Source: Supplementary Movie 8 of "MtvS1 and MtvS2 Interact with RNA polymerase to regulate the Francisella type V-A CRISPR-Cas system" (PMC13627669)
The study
The authors tag Cas12, the nuclease of the bacterium's own type V-A CRISPR-Cas system, with a red fluorescent protein and examine how its level depends on growth conditions and on the medium around the cells.

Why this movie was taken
It tests medium from an overnight culture that was filtered and then heated at 95 °C. Live parental-strain F. novicida U112 carrying chromosomal cas12-mCherry2, taken from exponential growth, are held in a microfluidic plate. Fresh BHI broth flows for 1 h, heat-treated spent overnight medium for 4 h, then fresh BHI for 3 h. Each frame merges phase contrast (grey, cells dark) with the RFP channel (Cas12-mCherry2; apparently magenta, judging from the frames). Three example fields, numbered at lower left, appear to play one after another, the clock restarting for each (0 to 480 min). The label strip also gives the medium. One image every 5 min; field 13 x 13 µm; scale bar 1 µm.

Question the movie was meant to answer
How, if at all, do cell shape, growth and Cas12-mCherry2 signal change as the medium is switched?

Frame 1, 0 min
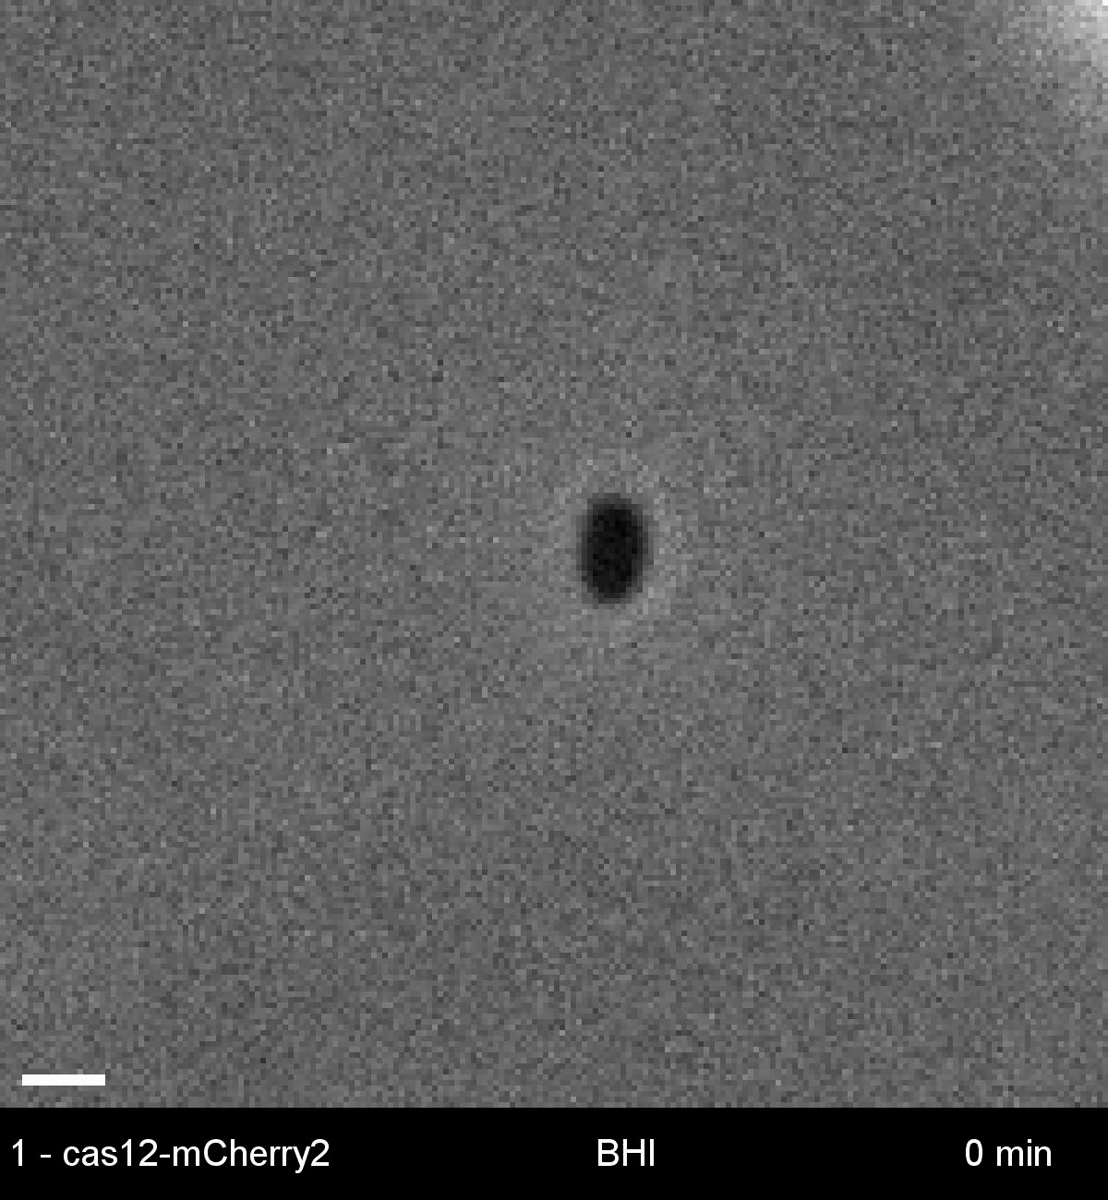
Francisella novicida is a small Gram-negative coccobacillus that carries its own type V-A CRISPR-Cas system. From other work, its nuclease Cas12 processes its own guide RNAs and, with a guide bound, cuts matching foreign DNA, such as phage or plasmid. Keeping that nuclease costs protein and risks self-targeting, so the cell has reason to tune its level to conditions. Here Cas12 is fused to mCherry2 at its chromosomal locus, so the red signal reports how much fusion protein a cell holds: synthesis raises it, while growth and division dilute it, and fluorophore maturation delays any rise.

The switch to spent medium asks whether whatever an overnight culture leaves behind, or uses up, alters Cas12 level and growth. Heating at 95 °C should inactivate most proteins but spare many small molecules and would not restore consumed nutrients. The return to BHI tests reversibility.

At the start, in BHI, a single cell lies in the field: a short, smooth oval of about 1.3 by 0.8 µm, evenly phase-dark, which suggests an intact, dense cytoplasm. It has no visible constriction, so it is probably early in its division cycle. Cas12-mCherry2 is not detectable above background, meaning a low level at this display scaling, not proven absence. One frame cannot show growth.

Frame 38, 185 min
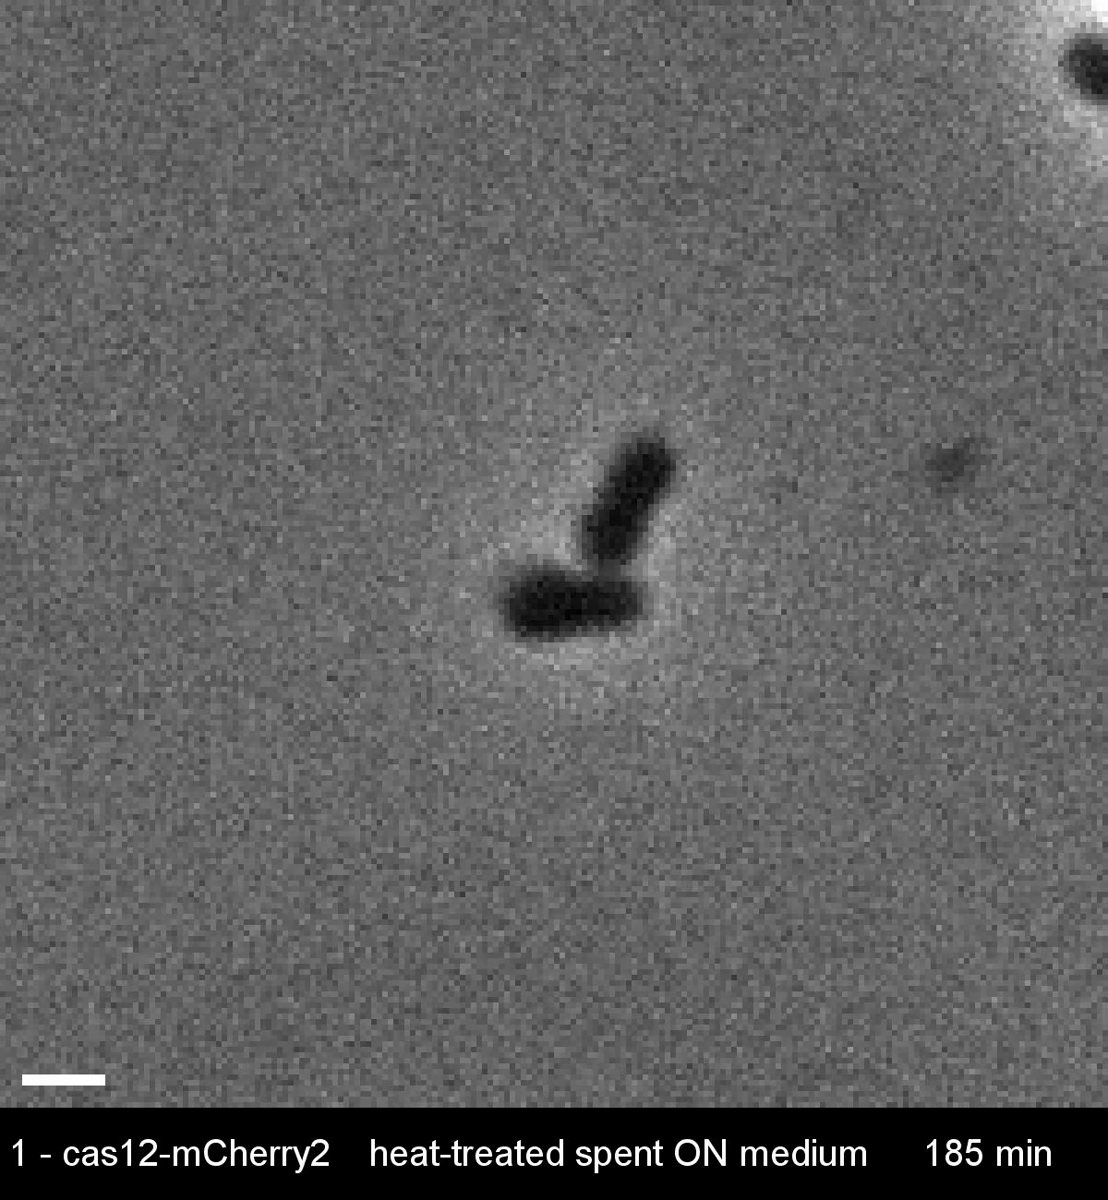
The cell grows and divides in fresh BHI, then its two daughters slow sharply and nearly stop in heat-treated spent medium. The mother lengthens from about 1.3 to 2 µm in 30 min and has become two cells by 60 min; cell area doubles in about 55 min. Within 15-30 min of the switch that rate collapses. The daughters still lengthen from about 1.4 to 1.7 µm by 125 min, but their combined area then barely changes, and neither has divided by 185 min. The upper daughter becomes slightly slimmer, while the lower one does not: it is broader, most clearly at one end. Both stay phase-dark and intact, which argues for growth arrest rather than lysis.

So quick a slowdown probably reflects consumed nutrients, perhaps through a stringent-type response; heat-stable waste or signals could also contribute, and this movie cannot separate them.

Cas12-mCherry2 remains undetectable in both daughters. With growth nearly stopped, little dilution would hide new protein, so two hours without signal argues against strong induction, though small changes could be missed. Arrest alone therefore does not visibly raise Cas12 here.

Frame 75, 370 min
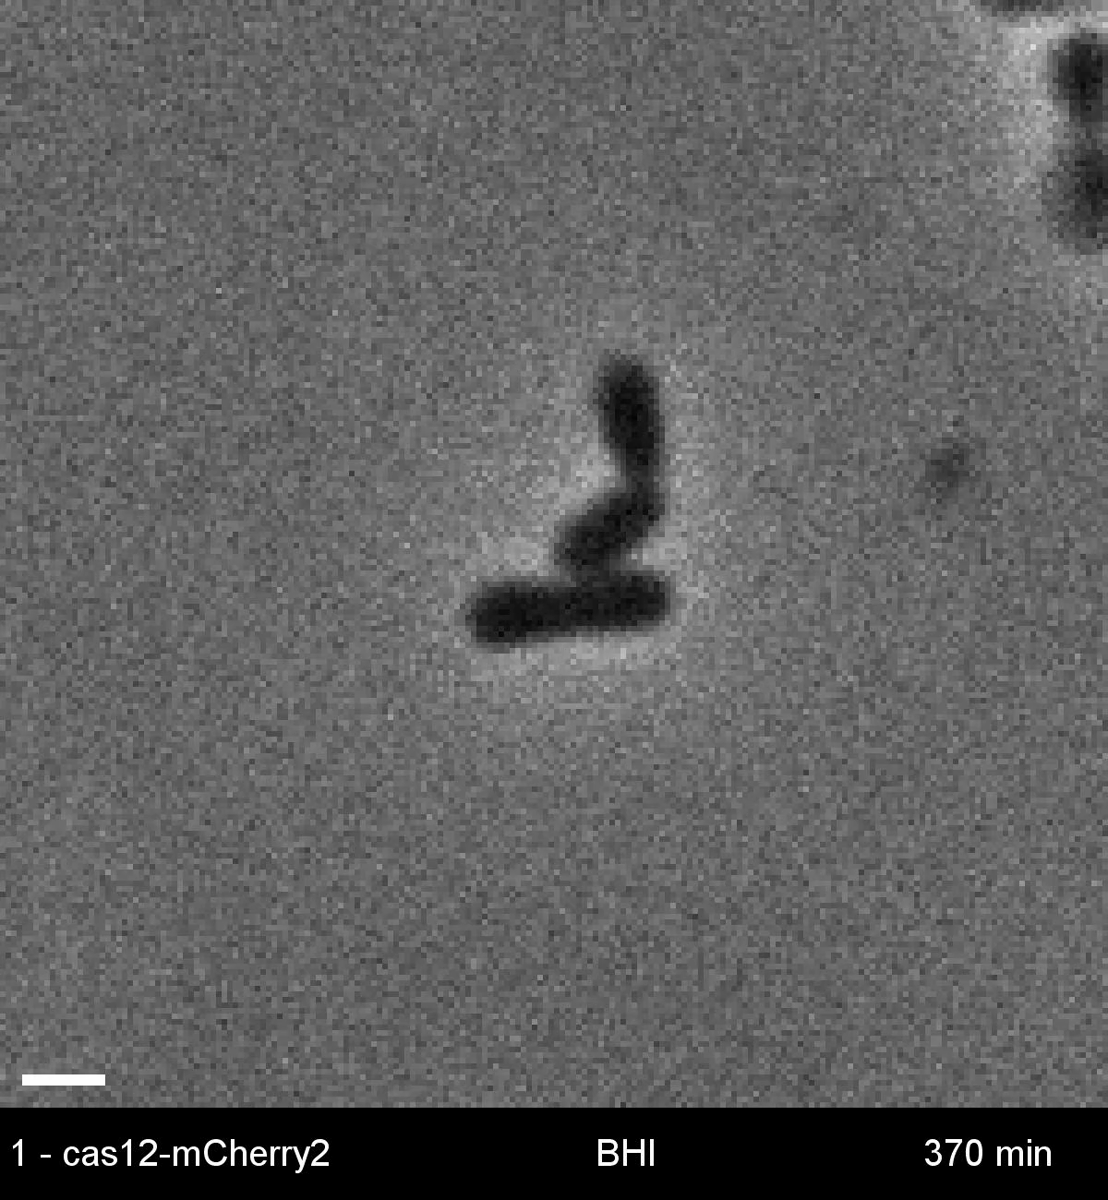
The two daughters stay nearly arrested through the rest of the spent medium, then resume growth soon after BHI returns at about 300 min. Between 185 and 280 min neither divides and their combined area barely changes, but the lower sister changes shape: it shortens from about 1.7 to 1.45 µm while widening from about 0.7 to 0.8 µm. Tilt would shorten it without widening it, so this is probably partial rounding. In the companion movie with unheated spent medium, cells round much further, most becoming nearly spherical, so this looks like a weak form of the same response.

By 310 min the upper cell has a visible waist, by 340 min it is deeply constricted, and by 370 min its two offspring meet at an angle, so it has divided. The lower sister lengthens to about 2.4 µm, returning to a rod, but remains one cell. So fast a restart means the arrest was reversible, and fits relief of starvation or removal of an inhibitor. The upper cell probably stopped late in its cycle, perhaps with its chromosomes already replicated, so it needed little growth before dividing.

Cas12-mCherry2 forms no visible cell signal through nearly four hours of spent medium and early recovery. The long, low-dilution arrest makes slow maturation an unlikely excuse, strengthening the case against strong induction in this field.

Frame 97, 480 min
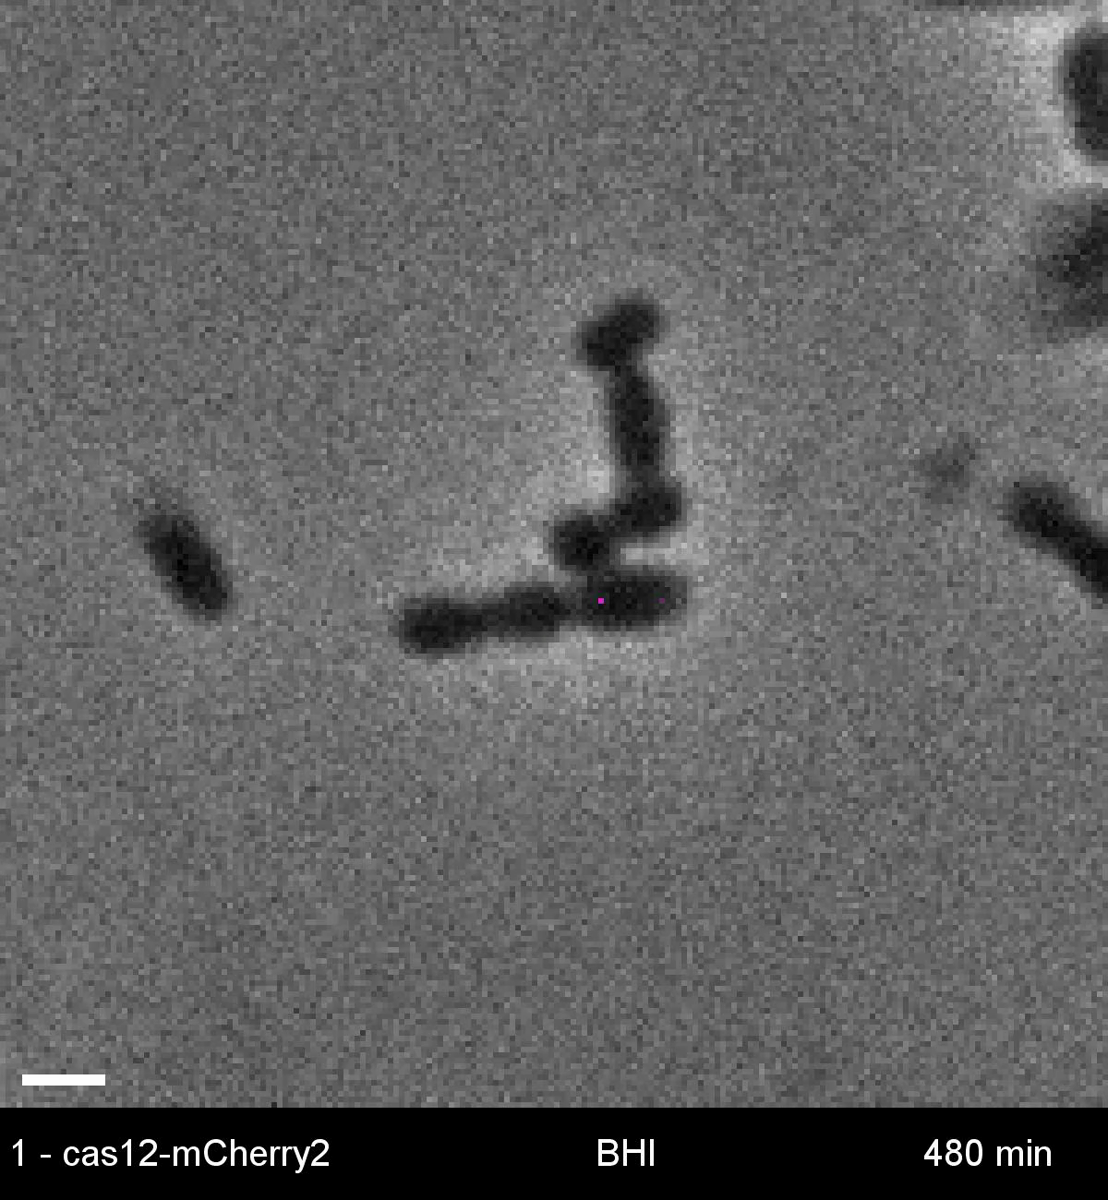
The lineage keeps dividing in fresh BHI, but it grows more slowly than before treatment and slows again near the end. The lower sister splits by 390 min, at most about half an hour after the upper one, and one of its daughters has divided by 445 min. The topmost cell reaches about 2 µm and also divides by 445 min, and its sister by 480 min, so two slowed cells have become seven. Summed cell length doubles in roughly 2 h between 370 and 435 min, against about 1 h before treatment, and rises only about 10% in the last 45 min. Division has therefore recovered faster than growth, which leaves the new offspring short, near 1 µm. The remaining lower daughter even shortens from about 1.6 to 1.3 µm while broadening after 440 min, which elongation would not produce. The cause of this late slowing is not visible. The separate cell now lying to one side was absent at 460 min, so flow probably carried it in.

Cas12-mCherry2 still forms no cell-wide signal. A lone pixel at 460 min and a bright and a faint one at 480 min all fall inside cells, the last two in the broadened daughter. They may be a trace of fusion protein but are too few to establish a rise.

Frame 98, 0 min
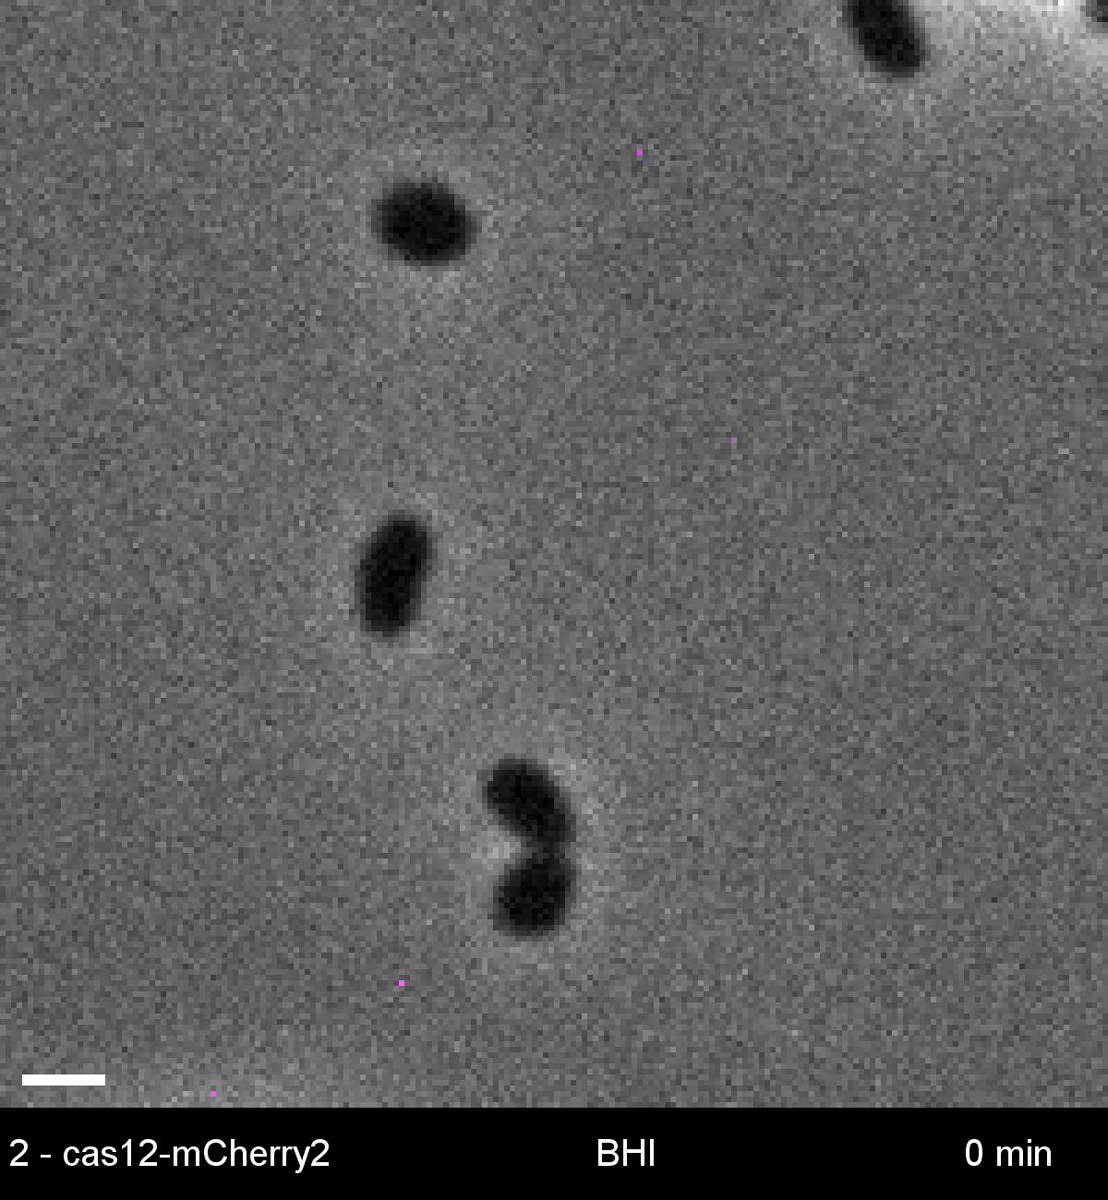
The movie restarts with an independent group of exponentially growing cells in fresh BHI, so nothing here continues the first lineage. The cells sit at different points in their division cycle, as expected for an unsynchronised culture. One is a nearly round coccobacillus about 1.1 µm across, perhaps newly divided or partly seen end-on, and another is an oval of about 1.5 by 0.8 µm. Below them, two cells touch at a narrow junction and bend at an angle, so they are probably sisters that have just finished, or nearly finished, septation. All are evenly phase-dark, which suggests intact cells before treatment. This variety will help show whether arrest depends on cycle stage.

Cas12-mCherry2 is again undetectable in every cell, so the low baseline is not peculiar to the first founder. The few bright pixels lie in empty medium, so isolated pixels can arise without any cell and only repeated ones inside a cell would suggest fusion protein.

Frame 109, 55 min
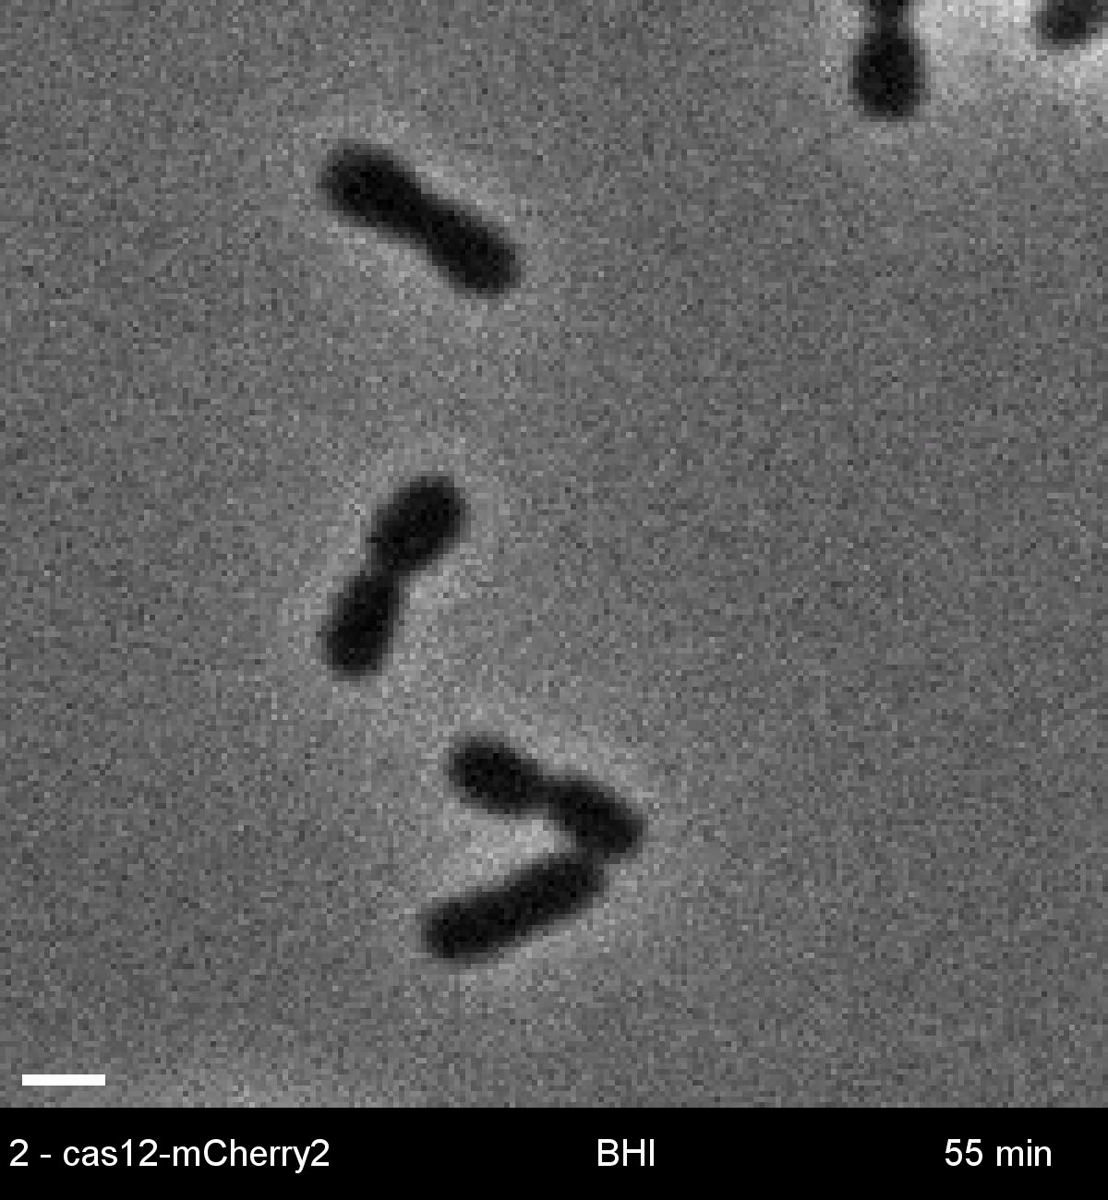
All the cells are growing quickly in fresh BHI and nearing division together, each roughly doubling its length or more in 55 min, which matches the roughly 1 h doubling of the first lineage. They elongate at near-constant width, then pinch at midcell. The middle cell goes from about 1.5 to 2.6 µm, with a slight waist by 45 min and a deep constriction by 55 min. The upper of the touching sisters pinches over the same period, while the lower one reaches about 2.3 µm with at most a faint waist. In other bacteria, an FtsZ-based ring directs wall synthesis inward to drive this step.

The nearly round cell also becomes a waisted rod about 2.6 µm long, so it was viable; some of its apparent lengthening may be settling from a tilted position. The sisters hinge open about one shared pole, as expected after septation.

Cas12-mCherry2 remains undetectable. Several cells will meet spent medium mid-constriction, testing whether they can finish dividing.

